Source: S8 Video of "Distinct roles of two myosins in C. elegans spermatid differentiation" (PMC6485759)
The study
The authors dissect spermatocytes from C. elegans males, culture them on slides in an optimized medium and film them live. Each secondary spermatocyte enters meiosis II to produce haploid spermatids, which shed unneeded cell contents into a residual body. The authors test what two actin-based motors, myosin II (NMY-2) and myosin VI (SPE-15), do in this process.

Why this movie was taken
It follows myosin VI in the control strain. Two connected secondary spermatocytes come from him-5 males (him-5 is used because it gives many males) expressing GFP::SPE-15 from the endogenous gene; green shows where SPE-15 is. Three panels show the same field: left, transmitted light; middle, GFP (green on black); right, the two merged (panels are not labelled; this is read from the frames). Spinning-disk confocal, one image every 30 s for 60 min; the focus could be adjusted to stay on the middle of the cells. Clock at top right is h:min:s. Scale bar 5 µm.

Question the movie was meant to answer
Where is SPE-15 in the cells during meiosis II and spermatid differentiation, and does its distribution change over time?

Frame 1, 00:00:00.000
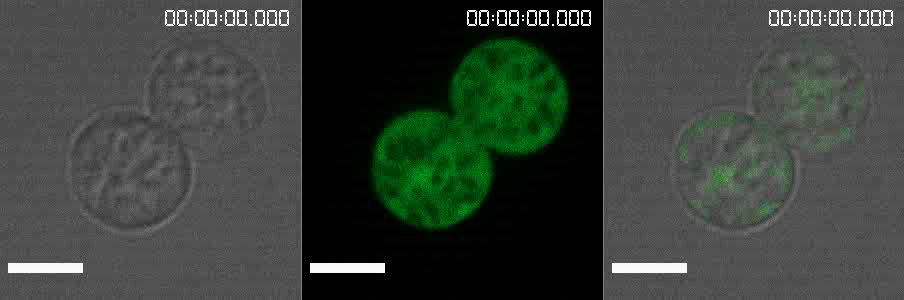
These two sister cells are secondary spermatocytes, still joined after meiosis I and each about to go through meiosis II. Normally each segregates its chromatids to two poles and then, instead of simply splitting in half, forms haploid spermatids that separate from a residual body. From other work, spermatids keep the chromatin, mitochondria and the fibrous body-membranous organelles (FB-MOs), which carry the major sperm protein, while ribosomes, actin, tubulin and much of the ER are left behind. This sorting needs actin-based machinery, because transcription has essentially stopped and the cell must partition what it already has. Myosin VI is unusual in walking toward actin's pointed ends, so where SPE-15 gathers could suggest whether it pulls cargo or shapes the boundary between spermatid and residual body.

At the start, neither cell is visibly polarized. Both are round, about 8 µm across, with no buds, and SPE-15 fills the cytoplasm throughout, without a continuous cortical band or a polar cap. Its signal continues across the contact, consistent with an open cytoplasmic bridge. The many dark gaps are places that exclude the motor, probably FB-MOs and mitochondria, perhaps with chromosomes or spindle among them; without a DNA marker, the exact meiotic stage is uncertain.

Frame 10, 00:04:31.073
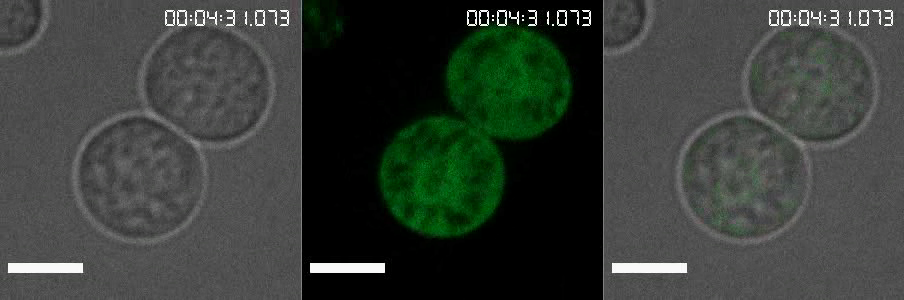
The cells are probably organizing or holding their meiosis II spindles, and SPE-15 has not yet joined any sorting step. In the lower cell, the organelles that exclude the motor line up by about one minute as radial spokes around a more continuous central zone, and this order is still partly visible at 4.5 minutes. Microtubules radiating from a spindle could align FB-MOs and mitochondria this way while keeping bulky organelles out of the centre. In the upper cell too, the larger gaps lie mainly toward the periphery. The small central dark spots could be chromosomes, but without a DNA or tubulin marker the stage remains a guess.

The brighter centre therefore probably reflects fewer excluding organelles, not recruitment of myosin VI. Both cells stay round, with no furrow, bud or polar accumulation. The signal joining them becomes narrower and dimmer, so the bridge may be constricting or leaving the focal plane; the overall dimming is probably bleaching or focus, not loss of motor.

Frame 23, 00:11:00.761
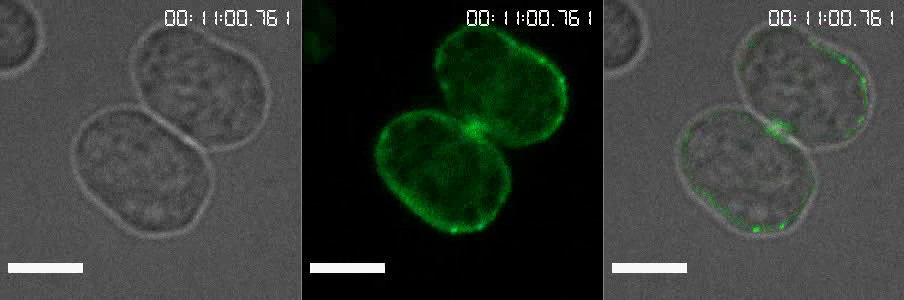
Myosin VI leaves the cytoplasm for the cell cortex just before the cells change shape, its first real redistribution. Faint SPE-15 patches appear at the edges between about 5.5 and 6.5 minutes; by 8 minutes both cells have a patchy rim and a bright focus at their junction, while the interior dims. Fading inside with brightening at the edge argues for recruitment of existing motor, which bleaching alone could not produce. Cell-cycle signals at anaphase II onset may be remodelling cortical actin and so creating binding sites, but actin is not labelled here.

From about 9 minutes the cells elongate, and by 11 minutes both are oval with flattened sides and roughly parallel long axes, consistent with anaphase II spindle elongation. Cortical SPE-15 is uneven, strong along the outer long sides, with bright puncta, yet no deep furrow or bud is visible. The persistent junctional focus suggests the bridge remains, so its earlier narrowing was probably a focus effect.

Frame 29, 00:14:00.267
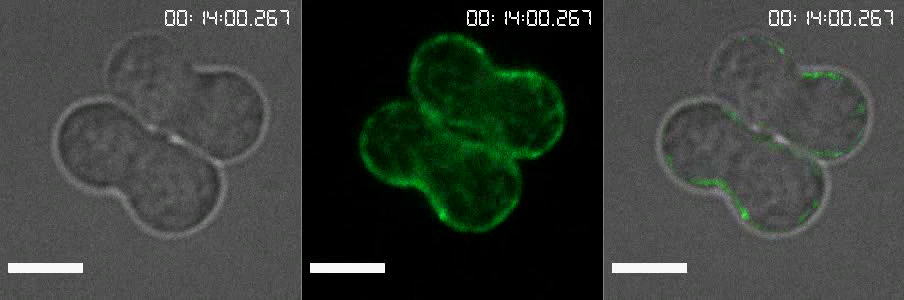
Both cells are now attempting to divide: each forms a one-sided furrow on its free side, opposite the sister contact, as expected once the anaphase II spindle separates the chromatids. Indentation is under way by 12 minutes, sharpens by about 12.5, and then the two-lobed shape largely holds, with broad connections between lobes. The contractile force probably comes from actin and myosin II, neither visible here. Attachment to the sister may hold the contact side flat.

Myosin VI enriches along the furrows, most clearly in the lower cell, where patches mark the site by 11.5 minutes, as the surface begins to change. It also stays on the lobes, so it looks like a cortical component rather than a narrow contractile ring.

The junctional SPE-15 focus peaks near 12–12.5 minutes, then spreads along the contact and fades, leaving dark slits. The bridge may be remodelling or widening, though focus could contribute. No residual body is distinguishable yet.

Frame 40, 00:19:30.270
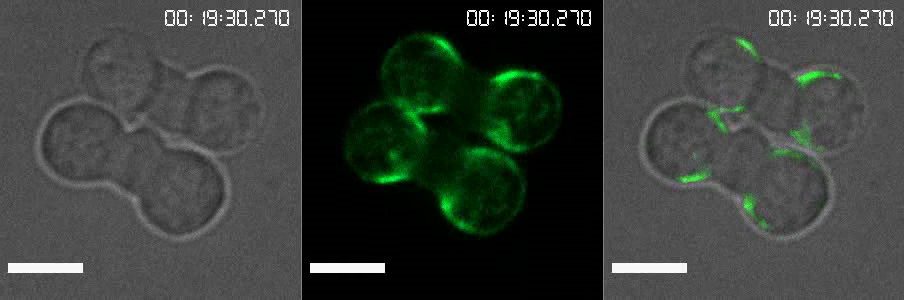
Both cells have stopped short of splitting in two and are now building a residual body between two budding spermatids. The furrow does not close. Instead, from about 17.5 minutes its site widens into a smooth, low-granularity middle segment flanked by rounder, granular lobes, suggesting that organelles are being kept in the lobes, although no organelle marker confirms this.

Myosin VI is excluded from this new compartment: the middle begins to dim by about 16–17 minutes and is almost dark by 19.5, while the lobes keep signal, so bleaching cannot explain the pattern. Its furrow enrichment was therefore transient. SPE-15 is now concentrated on each spermatid's cortex beside the residual body, as bright paired arcs that probably section a collar, strengthening fastest after 17.5 minutes as parts of the far poles fade. The motor probably moves toward the boundary along polarized cortical actin, or is selectively retained there. This position suits shaping the bud neck; cargo sorting remains possible.

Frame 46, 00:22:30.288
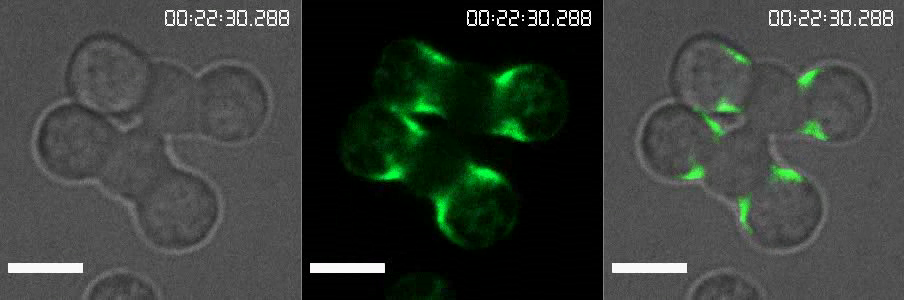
Each spermatid is focusing its myosin VI into a tighter band at the boundary with the residual body, while the buds become more distinct. The long SPE-15 arcs seen at 19.5 minutes shorten and thicken into paired wedges by about 21.5–22 minutes, as the sides and far poles of the spermatids fade further. This progressive shift fits pointed-end-directed movement or selective retention along polarized actin. A fainter band now links the paired wedges, best seen in the upper cell; it could be motor across the cytoplasmic boundary or an out-of-focus part of the collar.

The residual bodies remain smooth and nearly free of SPE-15. The upper one bulges outward by 22 minutes, leaving a sharper notch at its spermatid, so neck constriction is probably beginning, though all four spermatids remain attached. From 21 minutes, one pair of neighbouring spermatids swings apart while the residual bodies stay together, suggesting the sister cells are joined there, possibly through a persistent bridge.

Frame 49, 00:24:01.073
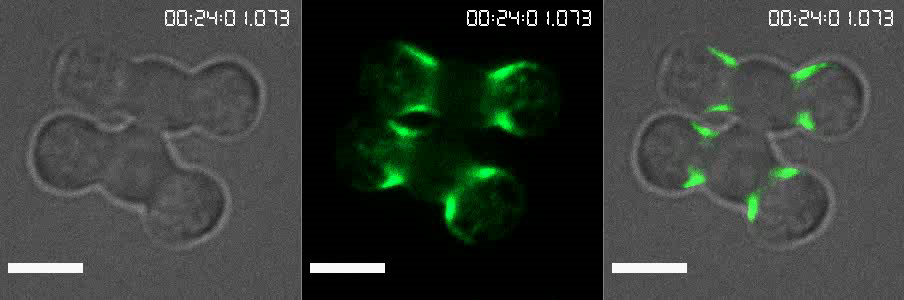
The spermatids are still packing myosin VI into their boundary with the residual body, but they are refining the collar rather than separating. The long SPE-15 tail along the side of the outer spermatid of the lower cell shortens to a compact rod by 23–24 minutes, and the other wedges stay bright at the necks. The residual bodies remain nearly free of motor. Opposing wedges come at most slightly closer, so neck closure is not yet evident and all four spermatids stay attached.

A faint SPE-15 band now crosses more of these interfaces, including the upper cell's inner spermatid by 24 minutes. It may be motor on actin spanning the cytoplasmic boundary, or a grazing view of the collar. A band across the neck would fit a role in partitioning contents as well as shaping the bud.

The upper residual body bulges more. That same inner spermatid tilts out of focus from 23.5 minutes, so its fading far pole is not reliable evidence of motor loss.

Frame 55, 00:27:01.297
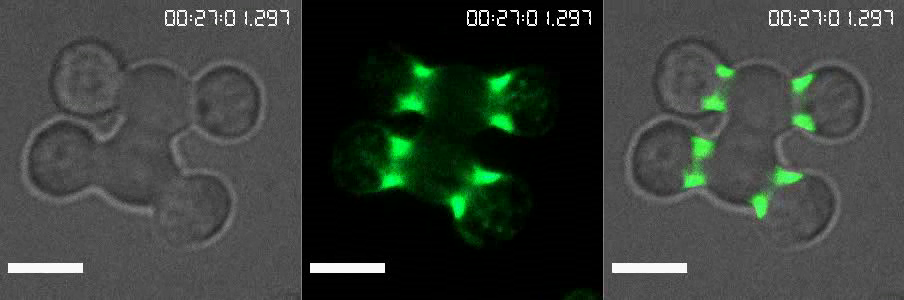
The spermatids are now pinching in at their necks, with myosin VI packed at the constriction; the closure that was not evident at 24 minutes is clear now. At all four boundaries the collar's outer width falls, from about 4.1–4.4 to 3.1–3.7 µm. The open gap between opposing wedges shrinks more, from roughly 1.5–2.5 µm to about 1 µm or less, so the wedges both approach each other and thicken inward. Because all four narrow, the tilting of one spermatid cannot be the whole explanation.

As the necks narrow, the motor changes from thin cortical strips to thick triangles that extend inward, and the far cortex stays faint. This suggests a collar being compacted, perhaps as more motor is delivered or retained on actin at the neck. In the published model, SPE-15 and actin form a ring that constricts the membrane between spermatid and residual body (PMC8021524). The narrowing here fits that, but localization alone cannot show whether SPE-15 supplies the force or stabilizes a neck closed by other forces.

Faint signal still joins the wedges, and scattered puncta remain in the spermatids. The residual bodies hold only a faint, steady background of motor, and no spermatid has detached.

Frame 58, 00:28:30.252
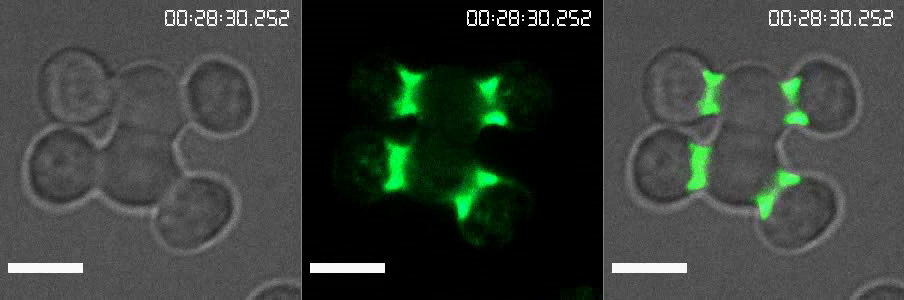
Myosin VI is filling in the boundary between spermatid and residual body, changing from paired wedges to a band across the neck while the neck itself keeps narrowing. The lower cell's spermatid in the closely adjacent pair goes first, its wedges joined by a bright bar at 28 minutes; its neighbour from the upper cell follows by 28.5. The other two lag, one with a dimmer bridge, the other with wedges still separate but closer.

The collars' outer width falls only from about 3.1–3.7 to 2.9–3.5 µm while the gaps between wedges nearly vanish, so the motor extends inward faster than the neck pinches. The staggered timing makes one overall focus shift less likely.

A thick ring with a narrow lumen would look like a bar once its opening is smaller than the optical section can resolve. This is more likely than a rigid plate, because in the study's detergent-opened cells SPE-15 and actin persist as open rings. Motor in the lumen could be soluble or loosely held, and it might still hinder passage of organelles. The residual bodies stay dim, and no spermatid has detached.

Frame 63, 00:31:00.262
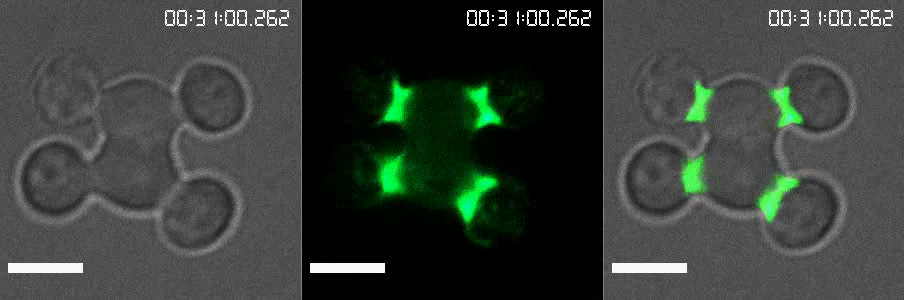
All four spermatids now have myosin VI spanning their boundary with the residual body, and all four necks are tightening. The two laggards fill in: the lower cell's outer spermatid has a continuous, curved band by about 29.5–30 minutes, while the upper cell's outer spermatid goes from separate wedges to a thin link at 29.5–30 and an hourglass by 31. The same sequence at staggered times supports a local, repeated process rather than a focus shift.

Every collar shortens over these 2.5 minutes: the lower cell's inner one from about 3.1 to 2.4 µm, both upper ones to about 2.5 µm, and the lower cell's outer one least, from 3.5 to 3.3 µm. Compared with about 4.1–4.4 µm at 24 minutes, this is sustained constriction, with infilling overlapping it. It fits a contracting SPE-15–actin ring, although actin is not labelled here.

A faint uniform SPE-15 haze begins to rise in the residual bodies and now exceeds the signal in the spermatid interiors, so a little motor is probably already entering the discarded side. The two residual bodies share a smoother, peanut-shaped outline with a fainter line between them, so they are probably merging through the bridge. All spermatids stay attached.

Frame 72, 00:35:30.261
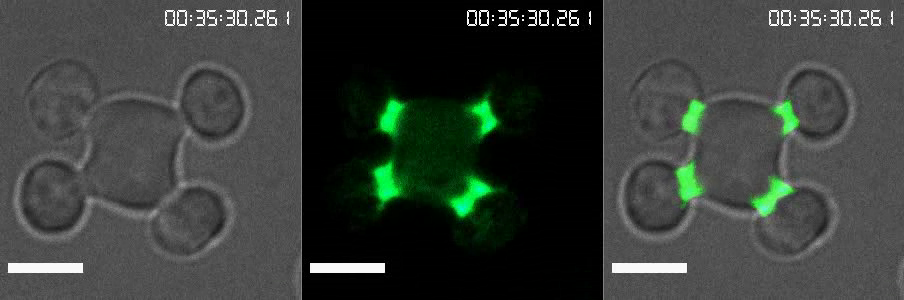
The spermatids keep tightening their necks as the two residual bodies merge into what looks like one shared compartment carrying all four. The peanut waist fills out between about 32 and 34 minutes, the line between the bodies disappears, and by 35.5 minutes the body is shorter and broad, with only gently curved sides. Widening of the persistent bridge, followed by cortical tension pulling the joined cytoplasm toward a rounder form, would explain this; other sister pairs in the study merge their residual bodies in the same way.

The collars shorten further, from about 2.5–2.6 to 2.1–2.2 µm in the upper cell and from 3.3 to 2.8 µm at the lower cell's outer spermatid. The lower cell's inner collar looks longer at 33 minutes, apparently with refocusing, and then shortens again to about 2.5 µm. It too is much narrower than the roughly 4 µm neck of 24 minutes, so the constriction is real even if single values depend on focus.

Myosin VI stays mostly on the spermatid boundaries, so merging does not release the collars. The residual-body haze creeps up while the spermatid interiors stay dimmer, so a small share of the motor is probably leaking or being released inward. No spermatid has detached.

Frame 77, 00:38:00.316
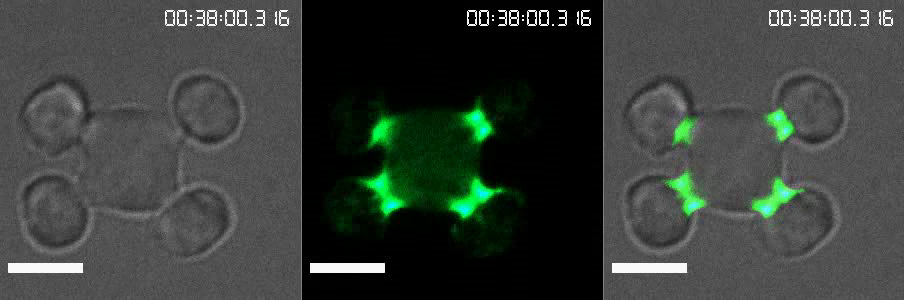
The spermatids hold their myosin VI collars in place, and their necks approach a minimum width. Between 35.5 and 37.5 minutes the collars shorten by a further 0.1–0.4 µm, to about 1.8–2.4 µm, roughly half their width at 24 minutes. All four spermatids stay attached to the shared, squarish residual body. SPE-15 is concentrated at its four corners, and a faint uniform haze fills it, now at least twice the signal in most spermatid interiors. Most of the motor is therefore probably anchored on actin at these boundaries, while a small part has moved into the residual body.

The abrupt change at 38 minutes is mostly a focus adjustment, since the outlines of all the cells change in a single step. In the new plane, the collar of the lower cell's inner spermatid looks like two bright wedges joined by a thinner waist, with short tails running onto the adjoining cortex, instead of a solid block. Both lower collars also measure wider, about 2.5 and 2.9 µm, so part of their latest narrowing was focus. A wedge-and-waist section fits a thick ring better than a flat plate. Faint puncta in the spermatids are also easier to see here, so they need not be new. Detachment is not visible.

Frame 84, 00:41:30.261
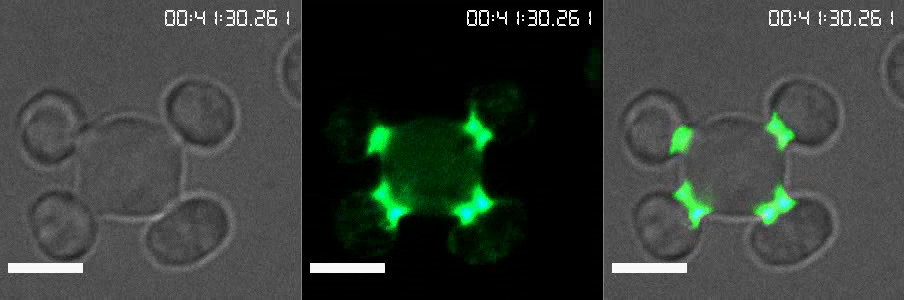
The spermatids keep myosin VI locked at their necks while the shared residual body continues to round up. Its upper margin becomes more convex by 41.5 minutes, as expected if cortical tension is smoothing the merged compartment, yet all four SPE-15 collars persist at similar brightness. The collars stay with their necks as the spermatids shift slightly around the body, which supports local anchoring, probably on actin. Short tails of motor along the adjoining cortex lengthen and shrink between frames, so they show no sustained flow toward or away from the necks.

The diffuse haze in the residual body holds nearly steady, so release from the collars has paused or is very slow. On the residual-body side of the lower cell's inner collar a slightly brighter patch is visible from about 40 minutes; this could be motor spreading inward from that collar, but out-of-focus collar signal could look the same. The two-wedge collars do not clearly shorten, staying about 2–3 µm wide, so neck closure has stalled after the earlier tightening, and no spermatid has detached.

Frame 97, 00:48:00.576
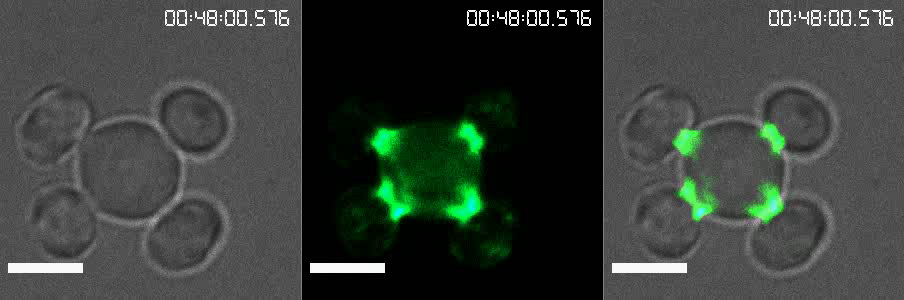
Myosin VI is shifting onto the residual-body side of its four boundaries, so the stable collars are starting to reorganize. The residual-body haze, steady until about 42 minutes, rises by about a quarter by 48 minutes. The patch beside the lower cell's inner collar flickers at first, then becomes a distinct plume reaching into the residual body by about 48 minutes. Diffuse SPE-15 also appears on the residual-body side of the upper cell's inner collar and the lower cell's outer one by about 47–48 minutes. Meanwhile the bow ties lose much of their spermatid-side flare, and both outer collars become bent bands following the residual-body margin. Such one-sided spreading argues against simple defocus.

The collar actin may be loosening or drawing inward, leaving motor with the discarded compartment. The residual body is now nearly circular, with a more continuous edge at the contacts, so the necks may be sealing. All four spermatids still touch it, however, and cytoplasmic separation cannot be confirmed. Puncta remain in the spermatids, brightest in the lower cell's outer one from about 46 minutes, so clearance there is incomplete.

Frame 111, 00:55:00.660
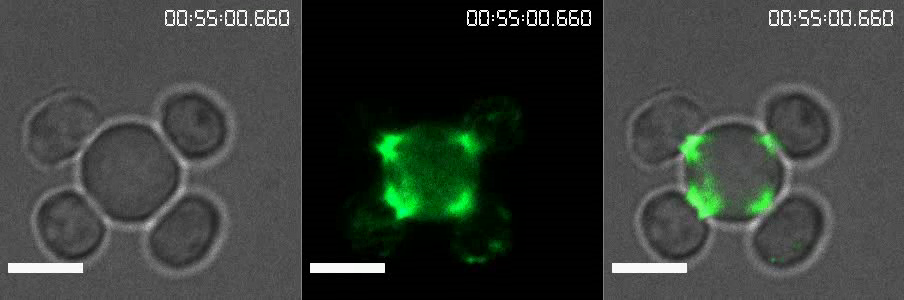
Myosin VI keeps accumulating inside the residual body, so more of the motor is being discarded with that compartment. The diffuse haze there climbs by more than a quarter over these seven minutes, which bleaching cannot explain. The lower cell's inner collar changes most: an arched strand projects inward by 50.5 minutes, then broadens into a diffuse patch. The arch suggests motor on a structure peeling inward, probably loosened actin, in addition to motor freed into the haze.

The collars themselves look dimmer and frayed, the upper cell's outer one most, but this cannot be read as motor loss: the cell outlines gain progressively broader halos over the same minutes and the total signal in the plane falls, as expected if the focus drifts away from the collars.

The spermatids gain no matching haze, which suggests the necks are sealed or nearly so. The residual body has an almost unbroken edge, even facing the spermatids, and the lower cell's inner spermatid looks rounder. Drifting focus may sharpen these edges, and all four still touch, so separation remains probable rather than proven.

A little motor stays behind: the lower cell's outer spermatid keeps bright puncta, which line its far cortex by about 49.5–51.5 minutes, so sorting is strong but incomplete.

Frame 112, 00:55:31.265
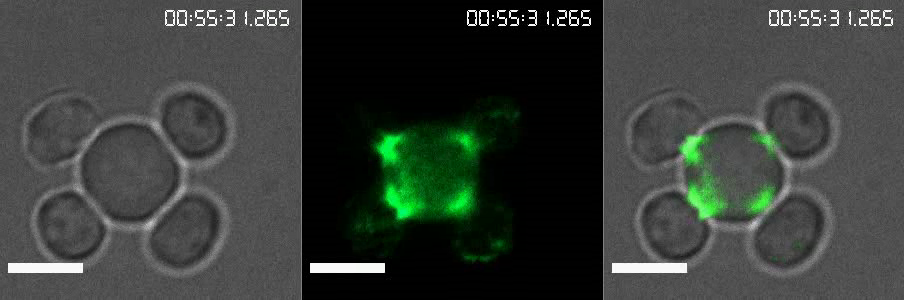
Myosin VI barely redistributes over these 30 seconds, which suggests that its release into the residual body is slow and limited by unbinding. All four SPE-15 patches keep their places on the residual-body margin. The broad patch spreading inward from the lower cell's inner spermatid also persists, with much the same gradient into the dimmer haze. Freely diffusing motor should even out across a compartment about 7 µm wide within seconds, so the motor in these patches is probably still bound, perhaps to a loosened actin meshwork, while only the uniform haze behaves like free motor.

The spermatids still gain no comparable haze, consistent with sealed or nearly sealed necks, though all four keep touching the rounded residual body. Puncta stay along the far cortex of the lower cell's outer spermatid, so this leftover motor seems to be held there, with small brightness changes no larger than frame-to-frame flicker.

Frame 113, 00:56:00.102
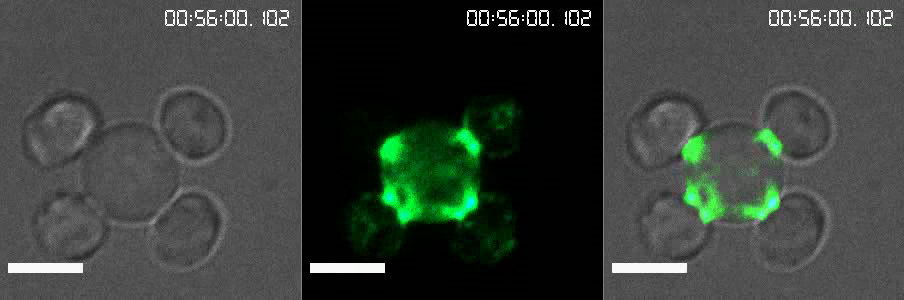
The spermatid boundaries still hold much of their myosin VI, alongside the motor already inside the residual body. Nearly every outline changes in one step, so this is mainly a refocus, and the sudden brightening of all four patches is not new recruitment. The haze at the centre of the residual body does not change in the same step, so it is not blur from the collars but motor spread through that compartment. In this plane, the upper cell's outer collar is a compact, bright bar about 2.4 µm across, no narrower than its width at 48 minutes.

The inward patch beside the lower cell's inner spermatid resolves into a loop around a small motor-poor gap, matching the arched strand seen at 50.5 minutes. This supports SPE-15 bound to a structure, probably peeled or loosened actin, rather than freely diffusing. The lower cell's outer collar bends along the residual-body margin, also suggesting bound motor.

Three spermatids show scattered puncta, so some motor stays behind. All four spermatids still touch the residual body; separation remains unproven.

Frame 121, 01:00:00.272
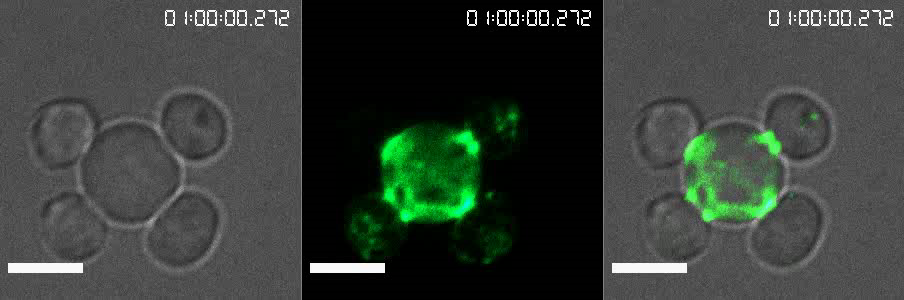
Myosin VI spreads from its four boundaries into the residual body faster than before, without emptying them. The haze through the residual body rises by roughly a fifth or more in these four minutes while the total signal in the plane changes little, so motor is probably redistributing within the compartment. SPE-15 between the lower cell's two collars strengthens into a nearly continuous band along the residual-body margin by about 58 minutes and persists to the end. The upper cell's inner collar broadens from a compact block into a patch grading inward. Because the loop and margin band persist, much of this motor is probably still bound, perhaps to loosened actin collapsing onto the residual-body cortex.

Puncta become clearer in three spermatids, especially the lower cell's inner one, where they surround a darker centre from about 57.5 minutes. They could mark motor on organelles, or simply a changing focal plane; they confirm incomplete clearance. The residual body ends with a continuous, rounded edge, so the necks are probably sealed, but all four spermatids still touch it. In other control pairs in the study, spermatids come away from the residual body at about this stage. The movie thus ends with most SPE-15 on the discarded side, before visible detachment.

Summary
Two sister secondary spermatocytes produce four spermatids around a shared residual body, while myosin VI moves from cytoplasm to cortex, to collars at the budding necks that tighten, and finally into the residual body. At 0 min SPE-15 fills both round cells. It reaches the cortex by about 8 min, the cells elongate by 11 min, and furrows form at about 12 min but do not close. By 19.5 min a smooth residual body separates two granular spermatids in each cell, and SPE-15 is largely excluded from it, lying instead on the spermatid cortex at its edge. This cortical motor compacts into wedges, which by 31 min link across each neck as the residual bodies begin to merge. Meanwhile the necks constrict: the collars shrink from about 4.1–4.4 µm wide at 24 min to about 2 µm at 37.5 min, then hold until about 41 min. A faint SPE-15 haze rises in the residual body from about 29–31 min, pauses near 40 min, then climbs with increasing speed, and most SPE-15 is on or in the residual body at 60 min, with all four spermatids still touching. Polarized actin probably guides and anchors the motor; spindle, actin and organelles are unlabelled here.

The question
This movie answers the localization question clearly for one sister pair: SPE-15 changes distribution repeatedly. It is cytoplasmic at 0 min, cortical by 8–11 min, concentrated on the spermatid side of the residual-body boundary at 19.5 min, and spans the tightening necks at 31 min. It spreads visibly onto their residual-body side by 48 min, and lies mostly on and in the residual body at 60 min, with puncta left in spermatids. The movie answers only partly how this happens, because one optical section cannot separate a thick ring from a solid plate, or show whether necks are sealed. In the study's detergent-opened cells SPE-15 and actin remain as open rings, so a ring is more likely. Localization cannot show what SPE-15 does; published work describes an SPE-15–actin ring that constricts the neck and releases the spermatid (PMC8021524), which rests on comparison with *spe-15* mutants.

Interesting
1. The sister residual bodies merge into one at about 31–35 min, probably through the bridge left by meiosis I. The outlines merge here and in other pairs of the study, so I am confident of that, less sure when the cytoplasm becomes continuous. Photoactivating a cytoplasmic protein on one side would test continuity.

2. SPE-15 is first excluded from the residual body, then discarded into it, beginning while the necks are still tightening. Unbinding at the residual-body side of the ring, or inward collapse of collar actin, could explain this reversal. The rise is clear and survives refocusing; the mechanism is a guess. Imaging SPE-15 with a live actin marker, photobleaching the collars, and acutely perturbing actin would separate bound from diffusing motor.

3. Spermatids keep SPE-15 puncta, seen faintly from about 16–24 min and brightest late, which may mark motor on organelles or residual actin. I am moderately sure they are real, but focus affects their visibility. Z-stacks with FB-MO, mitochondrial and actin markers would identify them, and longer imaging would show whether they persist after detachment.

